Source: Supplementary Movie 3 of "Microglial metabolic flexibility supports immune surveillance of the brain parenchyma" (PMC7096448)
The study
The authors image microglia in living mice and in acute mouse brain slices, and test how the supply of glucose and other nutrients, and drugs that block metabolic pathways, affect microglial shape, movement and response to local damage.

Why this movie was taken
It is the normal-glucose control for the laser-lesion test. It shows an acute hippocampal slice from an adult CX3CR1-EGFP/+ mouse, in which microglia express EGFP (shown in white on black), kept in artificial cerebrospinal fluid with glucose (10 mM in the methods). Two-photon imaging, in CA1 stratum radiatum according to the methods; live stacks were about 30 µm deep and are shown as projections. Single panel, 144 x 144 µm, 1 min per frame, 30 min in total, after an opening title card. High laser power was applied to a small area at minute 15. A red circle is drawn in the last frame; it probably marks the lesion site, but this is not stated. The lesion itself can be autofluorescent.

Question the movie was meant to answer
What do microglia and their processes do before and after a local laser lesion when glucose is present?

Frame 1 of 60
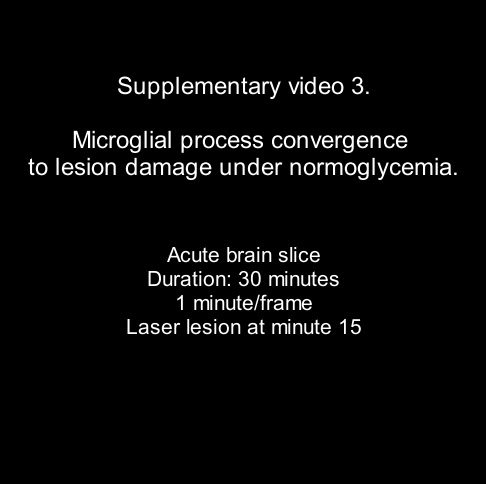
Microglia, the resident immune cells of the brain, are the system here: each has a small, fairly stationary soma and branched processes that tile the neuropil of CA1 stratum radiatum, among dendrites, axons, synapses and astrocytes. In healthy tissue, as known from other work, these processes continually extend and retract through actin remodelling, sampling their surroundings while the soma stays put. Injured cells spill ATP, which is broken down to ADP; microglial P2Y12 receptors sense these nucleotides and steer nearby processes up the gradient, so that within minutes their tips can enclose the damage. Both surveillance and directed growth cost ATP, normally supported by glucose through glycolysis and oxidative phosphorylation. EGFP expressed from the Cx3cr1 locus fills the microglial cytoplasm, so it reports cell shape rather than metabolic or calcium activity. Here glucose is supplied, giving the reference response: 15 minutes of baseline, then a focal laser injury. Slicing is itself an injury, so these cells may not be fully at rest even before the laser.

No microglia are visible yet, because this frame is only the title card; their baseline state cannot be judged. The card's "process convergence" announces the authors' result, which the coming frames must still show.

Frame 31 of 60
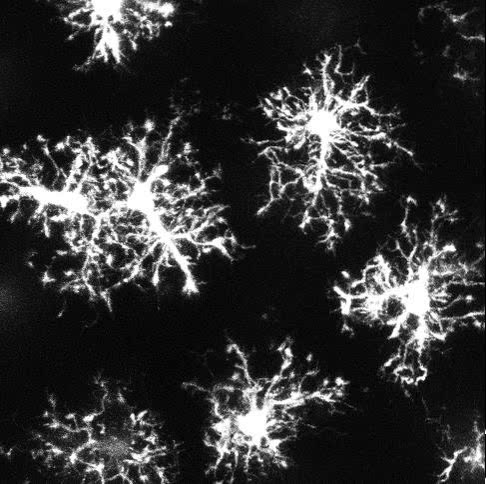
The microglia are in what is probably the opening minute of baseline, since half the movie's frames remain for 30 minutes of imaging. With glucose available they hold a richly ramified form: bright somata send out a few thick primary processes that split into dense fine branches, giving each cell an arbor roughly 50 µm across. Most cells occupy separate domains, probably kept apart by mutual avoidance between processes, though two close neighbours have arbors that meet and overlap in projection. The cell with a dim centre probably has its soma outside the imaged depth.

Many branches end in small swellings or splayed tips, which may be sampling or phagocytic endings, but one still image cannot show whether they are extending or retracting. Some stout processes could reflect mild activation by slicing. No arbor is yet skewed toward a common point and no lesion is visible, so the EGFP-poor neuropil between the cells is a useful reference for later process growth.

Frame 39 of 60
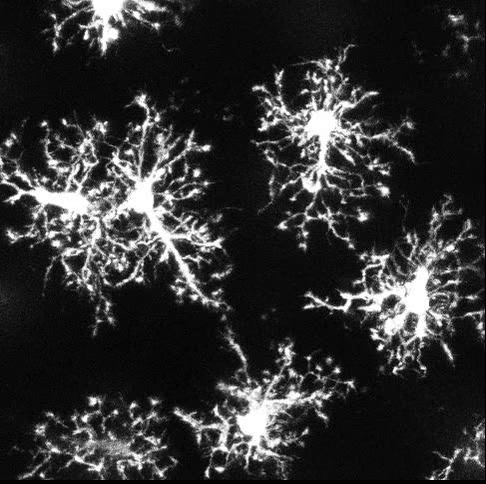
The microglia are surveying the neuropil: over about 8 minutes each soma stays in place while its arbor is continually rebuilt, with extension and retraction running side by side. The stout lower process of the right-hand cell in the touching pair loses its blunt end and tapers outward by roughly 10 µm. A branch of the bottom-centre cell grows up toward it, mostly in the last few minutes, so their tips nearly meet. The right-hand cell also sends a forked process into the central gap. Meanwhile its looped lower branch disappears, and the top cell's downward branches shorten.

A net advance of about 1 µm per minute is probably driven by actin assembly at the tips, with microtubules supporting the thicker shafts. Several processes enter the central gap, but the laser is not due until minute 15, so this is probably surveillance rather than a response to the lesion; a weak local cue or slicing damage cannot be excluded. Glucose-supplied cells thus already have mobile processes before injury.

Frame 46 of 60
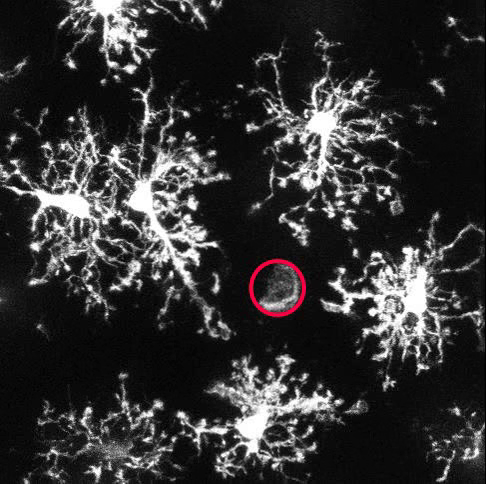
The microglia have just met focal damage and are probably beginning to respond. Up to the last frame before the lesion they keep surveying, with somata fixed. The bottom-centre cell's upward branch withdraws within about two minutes, so its near-contact with the stout process was transient, and the right-hand cell's inward process also ends slightly shorter. No common target emerges, which supports reading the earlier movements as surveillance.

In the current frame a hazy disc about 12 µm wide appears abruptly within the circle, in neuropil that held no obvious processes. It is probably autofluorescent, laser-damaged tissue rather than gathered microglia. Already, the stout process and the nearest branches of the upper-right, right-hand and bottom-centre cells carry broader, lobed or hollow-looking endings. Such bulbous tips are known to precede directed growth driven by ATP/ADP and P2Y12, a likely cause here. Swelling occurs on some branches facing away too, and no process has reached the lesion, so convergence is not yet shown.

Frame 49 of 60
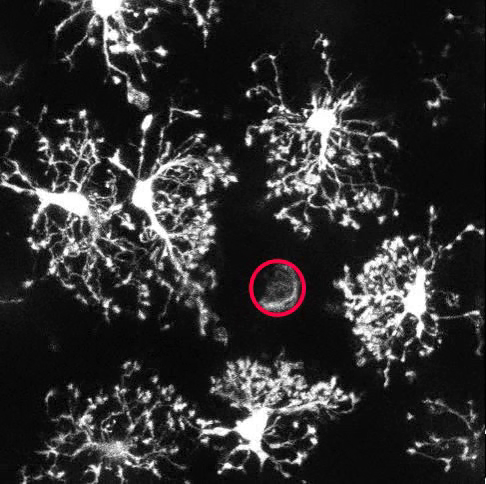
The microglia are polarising toward the injury, building a front of new tips while withdrawing the rear. Over about 3 minutes, the lesion-facing sides of the right-hand, bottom-centre and near-left cells become dense fans of short, bulb-ended branches, while somata stay within about 1 µm of their places. Branches facing away shorten at the same time: the right-hand cell has already lost roughly half of its rear arbor as seen in projection, and the near-left cell's upward process has shortened from over 30 to about 20 µm and now ends in a bulb. Membrane and cytoskeleton are probably being redirected toward the source, consistent with ATP/ADP acting through P2Y12 and Gi signalling to steer actin assembly; in other slices, blocking P2Y12 stops such directed growth but not surveillance (PMC5783715).

The pre-existing long branches do not visibly lead. The right-hand cell's forked process loses its nearest prong and the stout process grows hazy at its end, but both dim in place while the soma of the dim-centred cell comes into view, so a small shift in imaged depth is the likelier cause than retraction. The distant top cell extends a broad-ended process roughly lesionward, perhaps because the signal is spreading. The lesion keeps its outline and dims slightly; visible tips still stand about 10 µm or more away, so the cells have oriented but not converged.

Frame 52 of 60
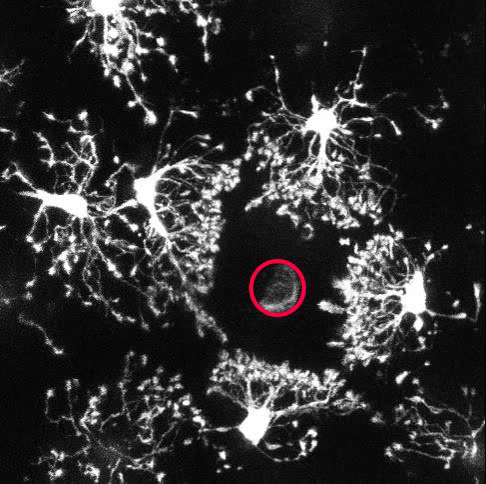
The microglia are turning from symmetrical arbors into one-sided ones, withdrawing from the rear while their lesion-facing fronts close into a broken ring. The near-left cell loses its bulb-ended upward process, about 20 µm long, within about 3 minutes, and the rear arbors of all four cells around the lesion are now well under half of their area at baseline. Thin radial stalks feed crowded bulbous tips in the bottom-centre and right-hand cells, suggesting that membrane and cytoskeleton are being recycled forward, though rear loss and front growth could also be independent.

The near-left front gains only about 2 µm and the bottom-centre front hardly moves. The upper-right cell now joins, filling its lesion-facing side with lobed tips. Cells beyond the ring orient too: the top cell's process grows about 6 µm roughly lesionward, the dim-centred cell has raised long branches on its lesion-facing side while its opposite side has not grown, and a cell at the lower-right edge sends out thin processes. With somata some 70–100 µm from the damage, these cells strengthen the case for a diffusible cue such as ATP/ADP.

The right-hand cell's club-shaped prong is visible again about 6 µm from the damage, where it stood just after the injury, so it had left the imaged depth rather than retracted. No process has reached the lesion.

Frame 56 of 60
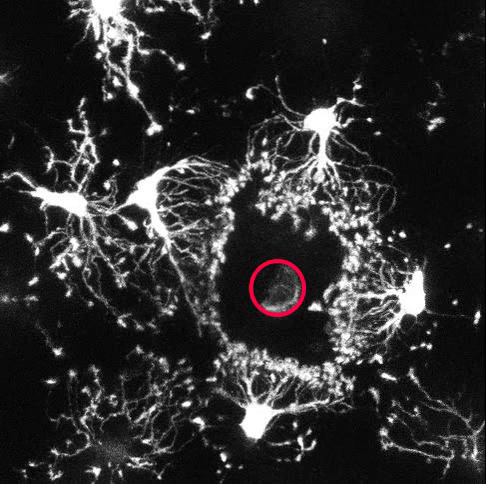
The microglia are joining their separate fronts into an almost continuous cordon around the injury. Over about 4 minutes, tips of the upper-right and right-hand cells bridge the space between them, and the bottom-centre cell's front closes against both neighbours. Cells that kept separate territories at baseline now meet at their edges, so a shared damage cue probably overrides mutual avoidance.

In the near-left cell, the broad zone of bulbs condenses into a narrow rim on longer, barer, nearly parallel stalks. This suggests that tips are gathering at the front while shafts lengthen behind, with the fronts gaining only about 2–3 µm. Rear branches keep thinning, including the right-hand cell's backward process, now a faint thread, while the distant top cell gains another 4 µm.

The right-hand cell's club-ended process runs ahead almost to the damage, then its tip fades and leaves a seemingly detached bulb, through retraction, fragmentation or movement out of depth. The lesion is nearly encircled, but still not covered.

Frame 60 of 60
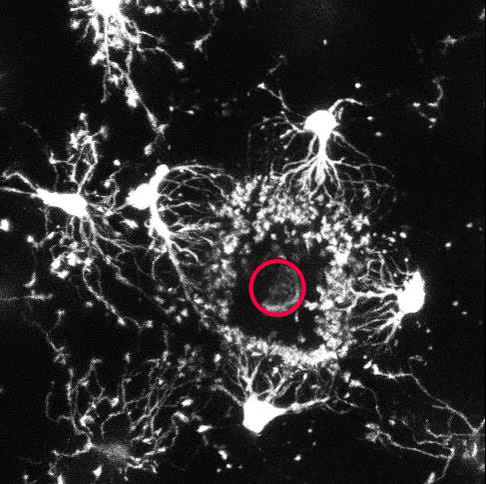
The microglia are now closing their joined fronts inward from all sides, speeding up to about 1.4 µm per minute from roughly 0.5 over the previous four. The rim gains about 3–5 µm in most sectors, the last notch between the near-left and upper-right cells fills, and the process-free zone shrinks from about 40 to 28 µm (diameter of a circle of equal area). By the latest frame, dim tips, probably partly out of depth, have entered this zone ahead of the rim and lie close to the lesion on the upper-right cell's side.

Behind the tips, the upper-right and near-left cells leave longer, barer shafts, while the bottom-centre cell's forked rear branch and the right-hand cell's backward thread disappear. This fits continued redeployment of membrane and cytoskeleton toward the damage, though a few bright beads stay where rear branches used to run. The bottom-centre soma itself edges nearly 2 µm lesionward. The distant top cell's leading end stalls and splits, with one bulb dropping about 6 µm, only partly toward the lesion, so its guidance is now less clear.

The apparently detached bulb lengthens, links back to the right-hand front, touches the lesion edge in projection and bends along it, then breaks up again. It was therefore probably a process partly outside the imaged depth, not a fragment.

With glucose, convergence is clear, but by 15 minutes the lesion is encircled, not covered. Glucose dependence needs the deprived slices.

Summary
Microglia hold their somata nearly still while actin-driven processes sample the neuropil. From other work, injured tissue releases ATP/ADP, and P2Y12 receptors steer processes toward it, whereas surveillance does not need P2Y12 (PMC5783715). For the first 15 minutes, richly branched, mostly separate arbors extended and withdrew branches with no common target. At about minute 15 (frame 46), a hazy, probably autofluorescent lesion appeared and nearby endings swelled. By about minute 18, neighbouring cells had built dense fans of bulbous tips facing it and were already losing rear branches. By minute 21 the fans formed a broken ring, and cells with somata some 70–100 µm away were also growing lesionward. By minute 25 the ring was almost continuous; by minute 29 it was closing at about 1.4 µm per minute, narrowing the process-free zone from about 40 to 28 µm. Bare, nearly parallel shafts then linked the somata to the crowded front; only the bottom-centre soma edged a few micrometres lesionward. Receptors, cytoskeleton and energy use were not imaged, so the mechanism is inferred.

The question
With glucose present, microglia survey without a shared direction before injury (frames 31–45), then polarise and converge on the lesion (frames 46–60). Frames 39, 49, 52 and 60 show the sequence best: balanced arbors, lesion-facing fans, rear withdrawal, then a closed ring around the lesion. The movie answers the descriptive question clearly for this slice. It answers only partly how the response ends: one process touched the edge in projection and dim tips came close, but the damage was encircled, not covered, at the last frame, and the lesion's signal never rose. This movie alone cannot show whether glucose is required. In the paper's glucose-free movie (Supplementary Movie 4) processes also converge and fill the lesion within about 8 minutes, though arbors there began closer; in the glucose-free slice with EGCG (Supplementary Movie 6) a similar lesion disc appears but no ring forms. These are single examples, so comparing rates or naming a fuel pathway needs replicates.

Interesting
1. Rear branches vanish as fronts grow, suggesting that each cell redeploys a limited supply of membrane and cytoskeleton. Projected rear area falls by about two thirds or more in all four near cells. Most front area, however, is gained in the first few minutes, while the rear keeps shrinking to the end, so transfer is uncertain; crowded tips may also overlap in projection. Tracking membrane photolabelled in rear branches, with volume measured in deep stacks, would test it.

2. Fronts arise mainly as many new bulbous tips rather than from existing long branches, and the tips advance as an even ring across cell boundaries. One long prong of the right-hand cell seemed to withdraw but reappeared in place after a depth shift, and later ran ahead of the ring. A diffusible cue reaching distant cells may override mutual avoidance; I am moderately confident of the pattern, less of the cause. Two-colour mosaic labelling, an extracellular ATP sensor and P2Y12 blockade would test it.

3. Isolated EGFP-bright dots remain behind the withdrawn arbors. Beyond the right-hand cell, a rear process first became beaded; after its shaft vanished, two beads stayed within about 1 µm of their places for some 9 minutes. They could be shed fragments, or swellings on threads too thin or deep to see; confidence is moderate that they are left in place, low that they are severed. Deeper, faster stacks with a membrane label, followed by electron microscopy, could distinguish these.

